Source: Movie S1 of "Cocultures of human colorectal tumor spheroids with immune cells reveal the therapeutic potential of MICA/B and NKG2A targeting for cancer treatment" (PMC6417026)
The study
The authors grow three-dimensional spheroids from the human colon cancer line HT29, add T and NK cell-enriched blood cells from healthy donors, with or without the cytokine IL-15, and follow what happens to the immune cells and to the tumour cells.

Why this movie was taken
It is the spheroid-alone condition of a live-imaging series; the companion movies show spheroids with immune cells, without or with IL-15. No immune cells are added here. Spheroids were made by seeding 10,000 HT29 cells per round-bottom, ultra-low attachment well and growing them for 5 days. One spheroid is shown in a single panel: grey is the transmitted-light image, green is CellEvent caspase-3/-7 dye, which reports activity of these apoptosis enzymes. Images were taken every hour on an Incucyte S3 system. The printed clock runs from day 0, 0:00 to day 3, 0:00. Scale bar 200 µm.

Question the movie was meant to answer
In a spheroid cultured without immune cells, where and when is caspase-3/-7 signal seen, and do the spheroid's size, outline and structure change over time?

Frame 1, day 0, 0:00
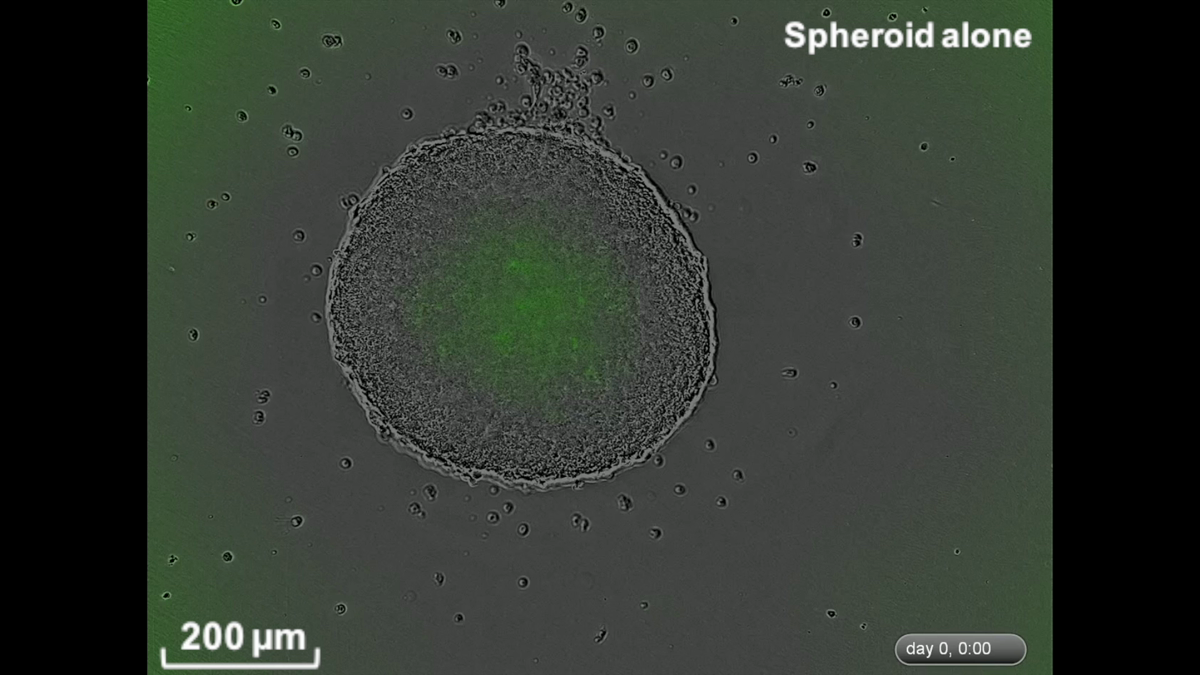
HT29 colon cancer cells, kept from attaching to the plastic, have bound one another into a single compact spheroid, probably through E-cadherin junctions as in other epithelial aggregates. Oxygen and nutrients reach it only by diffusion from the medium, so in spheroids of this size cells usually divide near the surface, while deeper cells become quiescent, hypoxic and eventually die. CellEvent reports that death when caspase-3/-7 cut its DEVD peptide, freeing a dye that binds DNA and fluoresces. With no immune cells present, this movie measures the tumour's own baseline of death and growth, against which immune killing can be judged.

After five days of growth the spheroid is nearly round, roughly 480 µm across, with a continuous, sharply bounded margin, so its cells are cohesive. Caspase signal is diffuse and confined to the central region, with a few brighter spots, while the outer layer is almost dark. This fits apoptosis in a diffusion-starved core, though autofluorescence and uncleaved dye in the thickest part could add to the haze; the glow at the field's edges is background. The scattered round cells and the loose clump against one side must be HT29 cells or their debris, never incorporated or shed, and they show little caspase signal.

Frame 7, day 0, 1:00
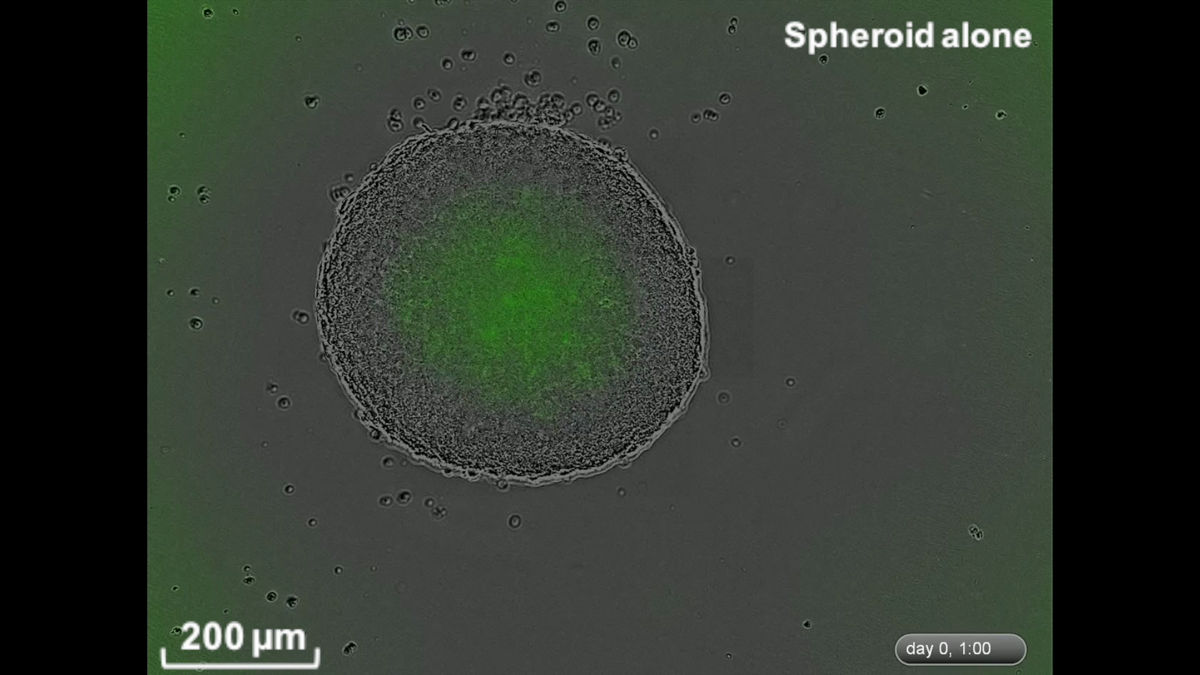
The core's caspase reporter has brightened within an hour and now fills the central region more evenly, to about 300 µm across, while the outer layer of HT29 cells stays almost dark. An hour is short for so many core cells to start apoptosis together. More likely, CellEvent is still diffusing inward and being cut by caspase-3/-7 already active there, and because the freed dye stays bound to DNA, signal accumulates even if the death rate is steady. Some newly dying cells could contribute, and this single step cannot separate the two; a plateau over the next hours would favour dye loading.

The spheroid itself keeps its diameter and sharp margin, so core caspase activity has not loosened its cohesive outer layer. The loose cells have been rearranged, and the clump has flattened against the spheroid; this is probably passive settling and medium flow, since the spheroid shifted slightly too and non-adherent HT29 cells have little to crawl on.

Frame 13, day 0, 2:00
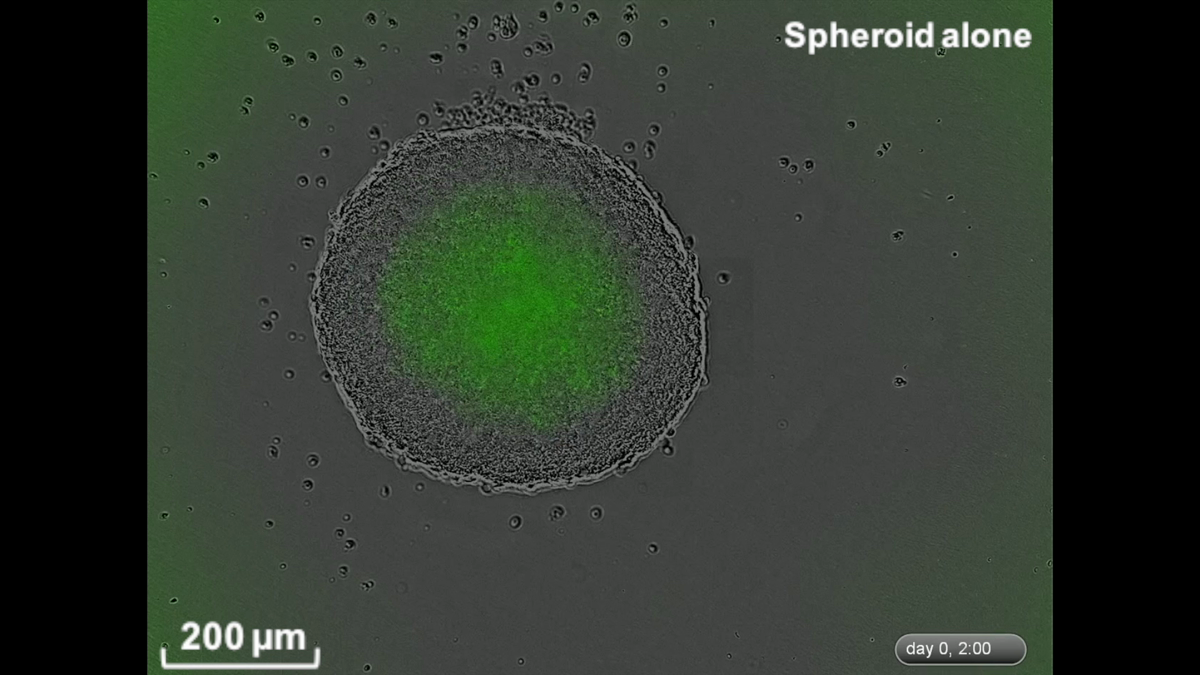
The caspase reporter is still accumulating in the core, with no plateau yet. The signal rises across the whole central region, including its previously patchy outer part, but its border moves outward only slightly, to roughly 320-330 µm across. The same zone of HT29 cells is therefore mostly getting brighter, rather than death sweeping into new layers. Continued CellEvent entry and cleavage by caspases already active there still explains this best, although ongoing apoptosis among core cells would look similar. The centre is brightest partly because light is collected through the greatest depth of core.

The outer 80-90 µm of cells stays nearly dark although it meets the dye first, so it lacks active caspase rather than access to reporter. That probably marks the depth to which oxygen and nutrients still sustain survival. The spheroid remains about 500 µm wide with an intact margin, showing no measurable growth or shedding. Loose cells have been redistributed again, consistent with passive drift, and remain largely caspase-negative.

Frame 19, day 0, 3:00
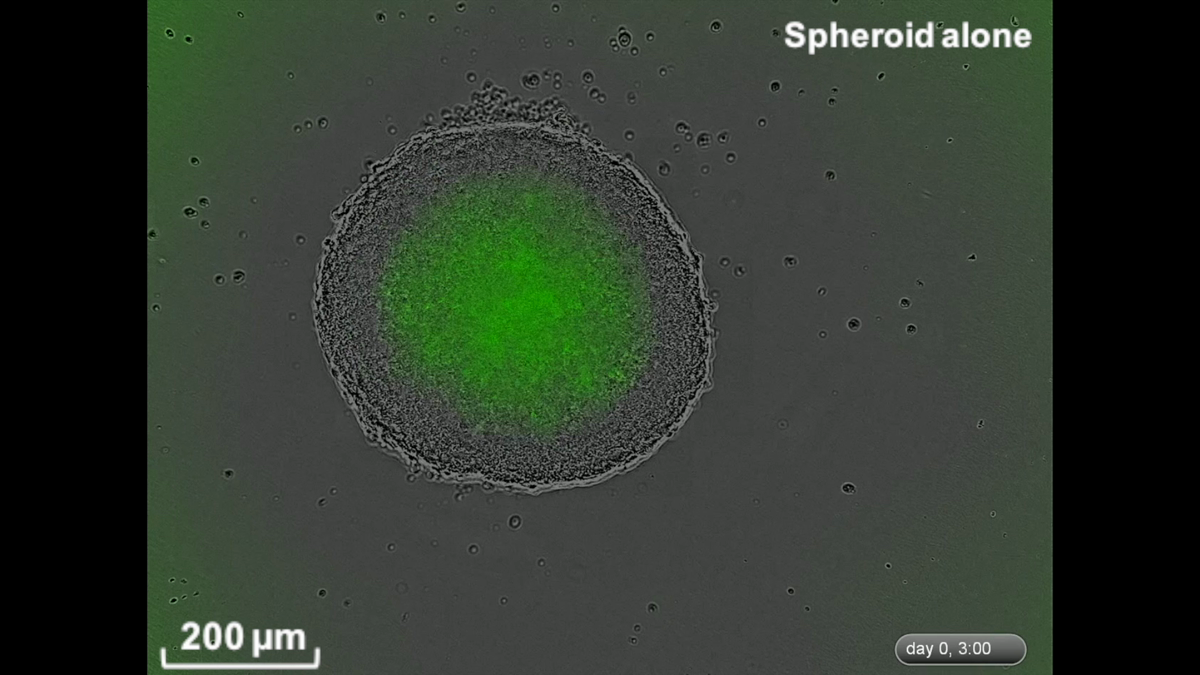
The core's caspase signal is still climbing, three hours into the recording, and most of the gain is again in cells that were already positive. The bright centre has broadened while the outer border of the signal has moved by little more than its own blur, to about 340 µm across. The absence of a plateau does not rule out dye loading, since CellEvent must cross a thick layer of packed cells, but it leaves more room for continuing apoptosis in the core.

A small group of distinct bright spots has strengthened at the core's edge, on the side away from the loose clump. These are probably individual HT29 cells or apoptotic fragments with high caspase activity, which suggests that some death is occurring where the starved core meets the viable rim. One frame cannot show whether that boundary is advancing.

The outer layer stays dark and cohesive, and the spheroid's size is unchanged within error. The loose cells have drifted again and remain mostly caspase-negative.

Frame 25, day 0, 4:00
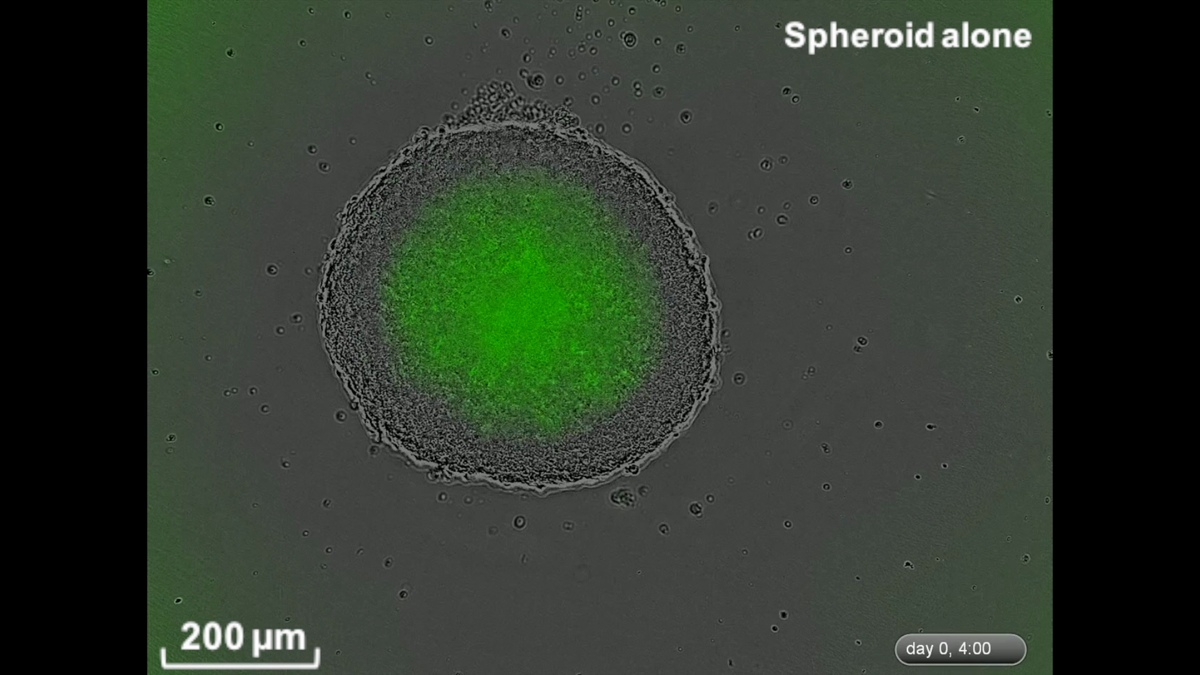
The HT29 core keeps accumulating caspase reporter, and the gain now shows most in its outer part, so that signal is more even from the centre out to the rim. The positive zone measures about 350 µm across, some 5 µm further out on each side, which is less than one cell diameter. As dim edge cells brighten they cross the visible threshold, so this small shift need not mean that death has spread to a new layer. Slow dye loading and continuing apoptosis both still fit.

The bright spots at the core's edge persist but stand out less as their neighbours brighten, which suggests those neighbours also contain active caspase or its accumulated product.

The outer layer remains dark and tightly joined, and the spheroid is still about 500 µm wide. A small caspase-negative cell cluster now lies just off the margin opposite the loose clump; it probably drifted there, since the adjacent margin shows no gap.

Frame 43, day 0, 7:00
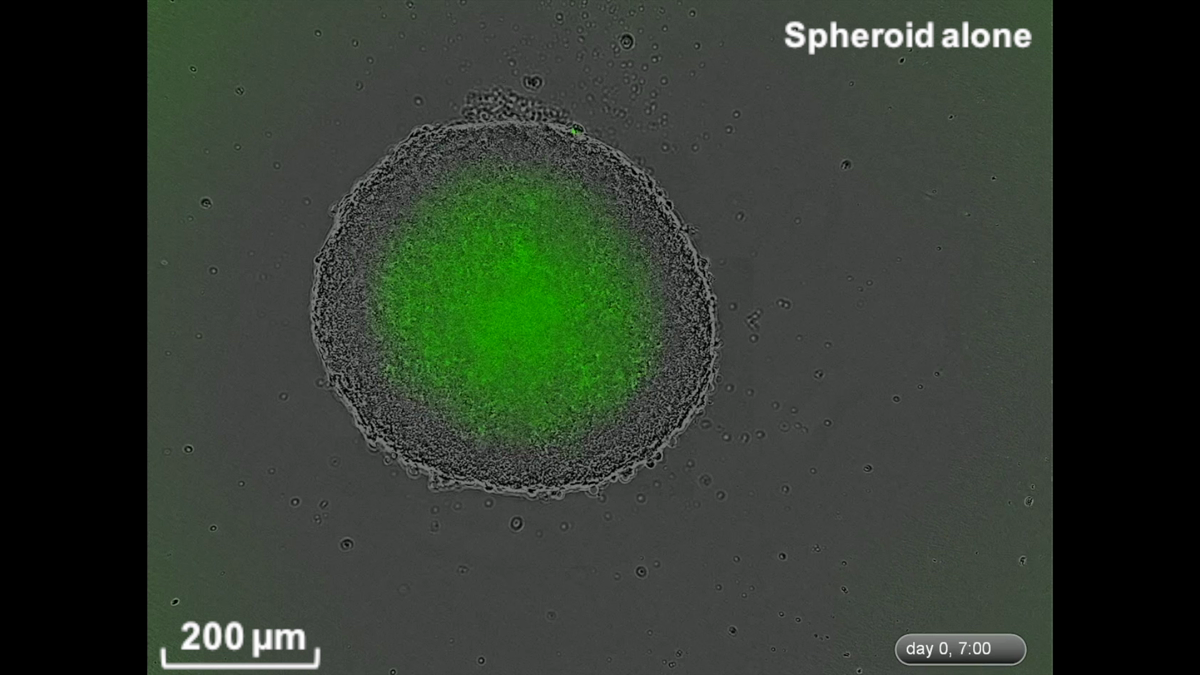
The core's caspase signal has nearly levelled off. After the steep early rise, brightness gained less than a tenth in these three hours, and each hour added less than the one before. The faint limit crept out from about 360 to 375 µm, and the outer core, which is below the display's ceiling, brightened only a little. This slowing is expected if CellEvent was loading into a core that already contained active caspase, so much of the early rise was probably dye catching up with existing death. Slow, continuing apoptosis there is not excluded, but no wave of death is moving into the rim.

One rounded, granular-looking cell at the spheroid's surface, beside the loose clump, turns faintly caspase-positive at 5:00 and is several times brighter at 7:00. It is probably a single HT29 cell undergoing apoptosis, either in the outer layer or resting against it; its neighbours remain dark.

Small round bodies now stud the margin opposite the clump. They could be surface cells rounding up or loose cells settling there, and they are caspase-negative. The outer layer stays continuous, and the spheroid is still about 510 µm wide, with no growth beyond measuring error.

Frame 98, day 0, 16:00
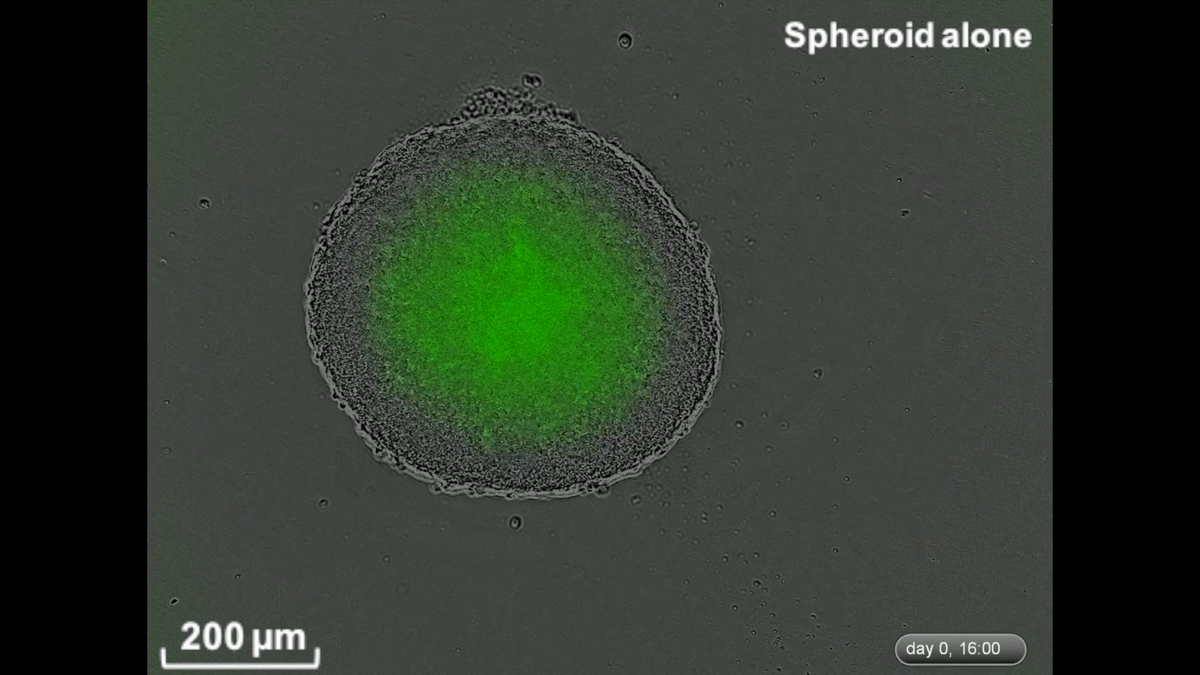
The spheroid is probably growing slowly through division in its outer layer, while the caspase-positive core holds its brightness and its faint edge moves outward with the margin. The spheroid has widened from about 510 to 530 µm and its other axis has lengthened slightly too. The faint limit of the caspase signal has widened by a similar amount, from about 375 to 395 µm, so the caspase-dark rim still measures about 70 µm; the brighter part of the core has hardly expanded. Slight flattening could also widen the outline, and no divisions can be resolved.

The core's centre stays bright and its outer part looks smoother without getting dimmer. The near-plateau supports early dye loading. A few cells at the inner side of the rim may now be dying as the surface moves away from them, though a softer image of the core's edge would look similar. A small caspase-positive focus has appeared by 10:00 at the core's edge, away from the clump, and persists at 16:00, probably a few newly apoptotic HT29 cells.

The caspase-positive surface cell fades after 7:00 but keeps a weak signal until 13:00. At 14:00 the signal and the rounded cell have both gone from the margin, so the dying cell probably detached or broke up, or turned out of view. The margin is continuous and smoother, with fewer protruding cells; they may have flattened into the surface or drifted off. The clump remains caspase-negative.

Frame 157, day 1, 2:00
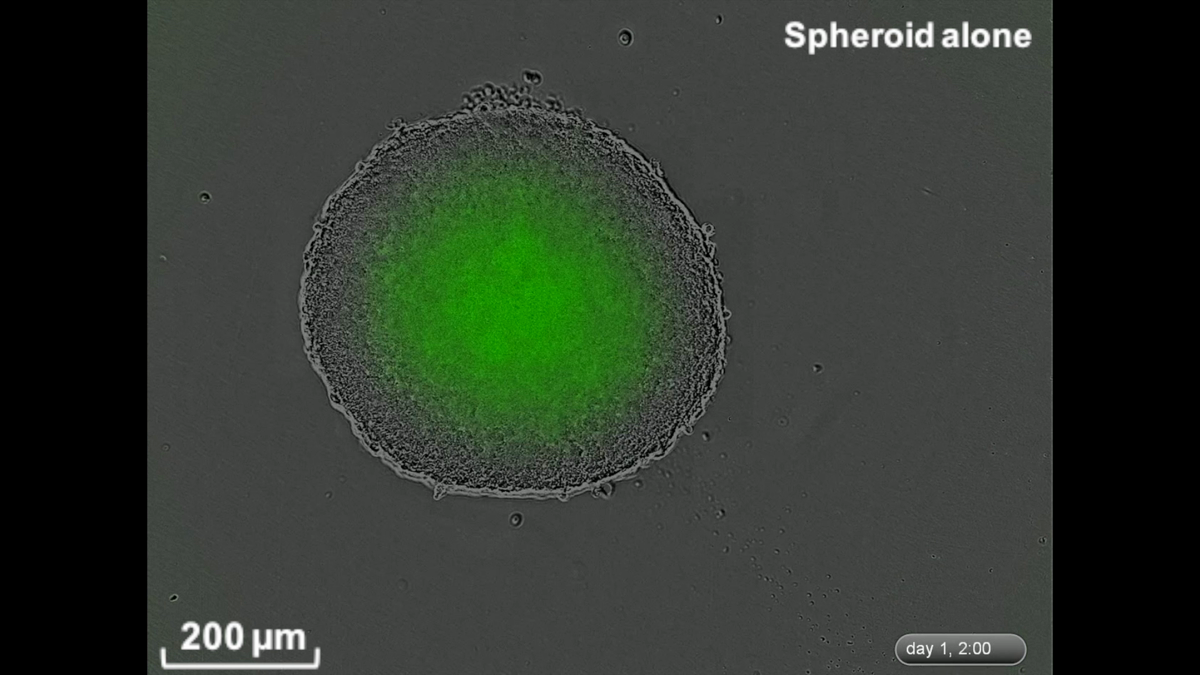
The spheroid keeps growing slowly, and the faint edge of its caspase-positive zone again advances about as far as its margin, which fits net cell gain in the outer layer around a slowly enlarging core. It has widened from about 530 to 545 µm, and the axis through the clump has lengthened by a similar amount. The faint caspase limit goes from about 395 to 408 µm, so the dark rim stays close to 70 µm thick, as expected if survival depends on distance from the medium. Division probably drives the growth, although flattening could add some width, and a softer image of the core would also push its faint edge outward.

The bright centre has broadened slightly and the core's signal has become smoother, with a softer edge but no loss of brightness. Freed dye or DNA spreading from disintegrating cells could cause this, as could a gradual loss of sharpness. The small focus at the core's edge was visible until about 19:00 and then faded into its surroundings, so it did not start a spreading front of death.

The margin has advanced into the base of the clump, which now looks thinner; its cells may be joining the spheroid or being covered by it. A few caspase-negative cells protrude elsewhere, but the outer layer remains continuous.

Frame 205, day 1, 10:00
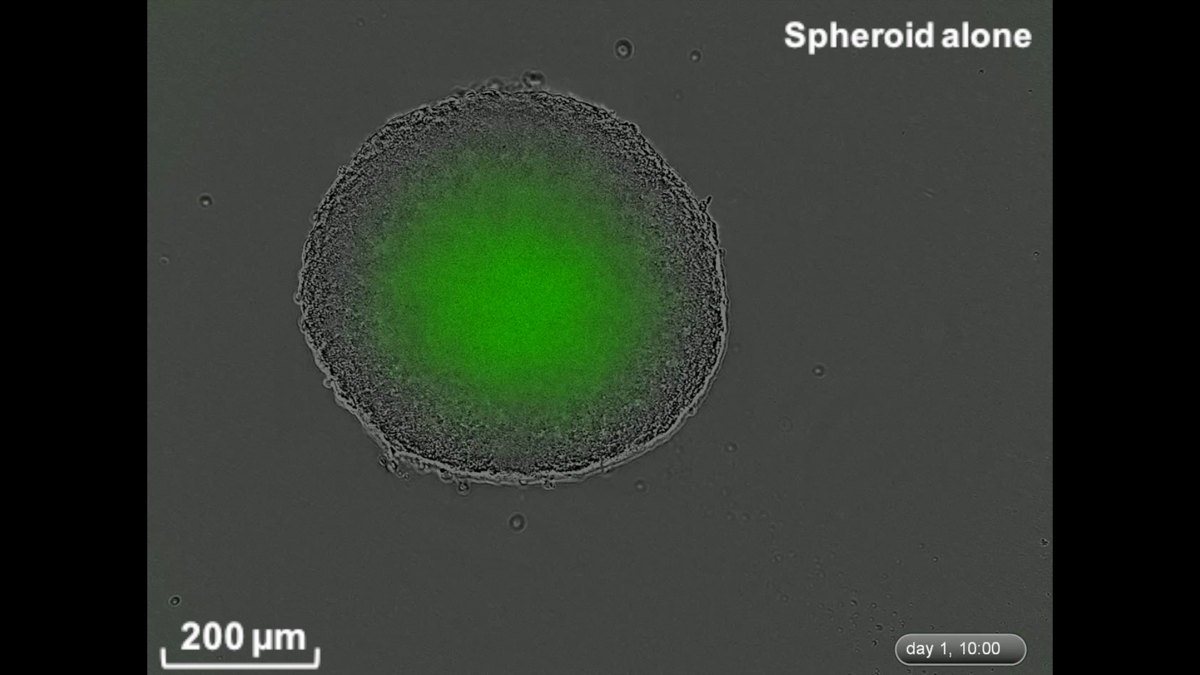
Net growth has nearly paused: the spheroid is still about 545 µm wide, and its other axis has gained only a few micrometres, within error. Cell division could continue in the outer layer if balanced by loss or thickening, which this view cannot measure.

The clump kept its cap-like form until 8:00, then had almost vanished by 10:00 as the nearby margin advanced over its position. The opposite margin retreated by a similar distance while neighbouring loose cells stayed put, so much of this step was movement of the whole spheroid, probably sliding or a slight roll. Adhesion may have drawn the clump's HT29 cells into the outer layer, but they could also lie hidden above or below it.

The core remains strongly caspase-positive but now sits slightly off-centre, away from the former clump, as a tilt or cells added on that side could produce. Its signal is smoother and dimmer at the edge, partly from the focus shift, so this is weak evidence for dye spreading. No new apoptotic foci appear in the rim, which remains continuous and largely caspase-negative.

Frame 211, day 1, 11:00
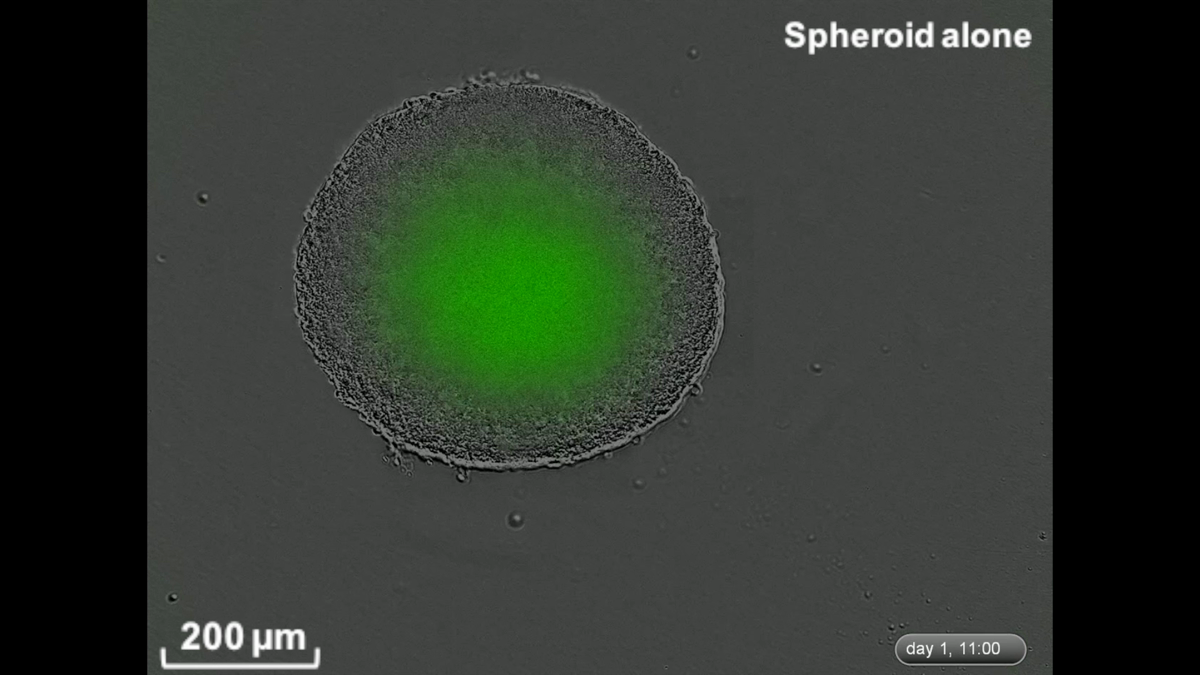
The spheroid appears to be still rolling or tilting rather than changing in growth or death. Its margin moved about 10 µm further toward the former clump's side, and the opposite margin retreated by slightly more. Nearby loose cells shifted only 2-3 µm. The bright caspase-positive core followed only partly, by 7-9 µm, while its faint outer zone kept up with the margins, so the bright part now lies about 25 µm off-centre, away from that side. A tilt of a slightly flattened body whose core sits at a different height could produce this within an hour; growth on one side would be too slow. The roughly 10 µm shortening along this axis also fits a tilt, while the width stays near 545 µm.

The core's caspase signal nearly keeps its brightness and extent, which suggests no new burst of apoptosis, and the rim remains intact and largely caspase-negative. A small projection on the margin is no longer visible and one loose cell has left its place, without any caspase signal; the projection probably detached or turned out of view.

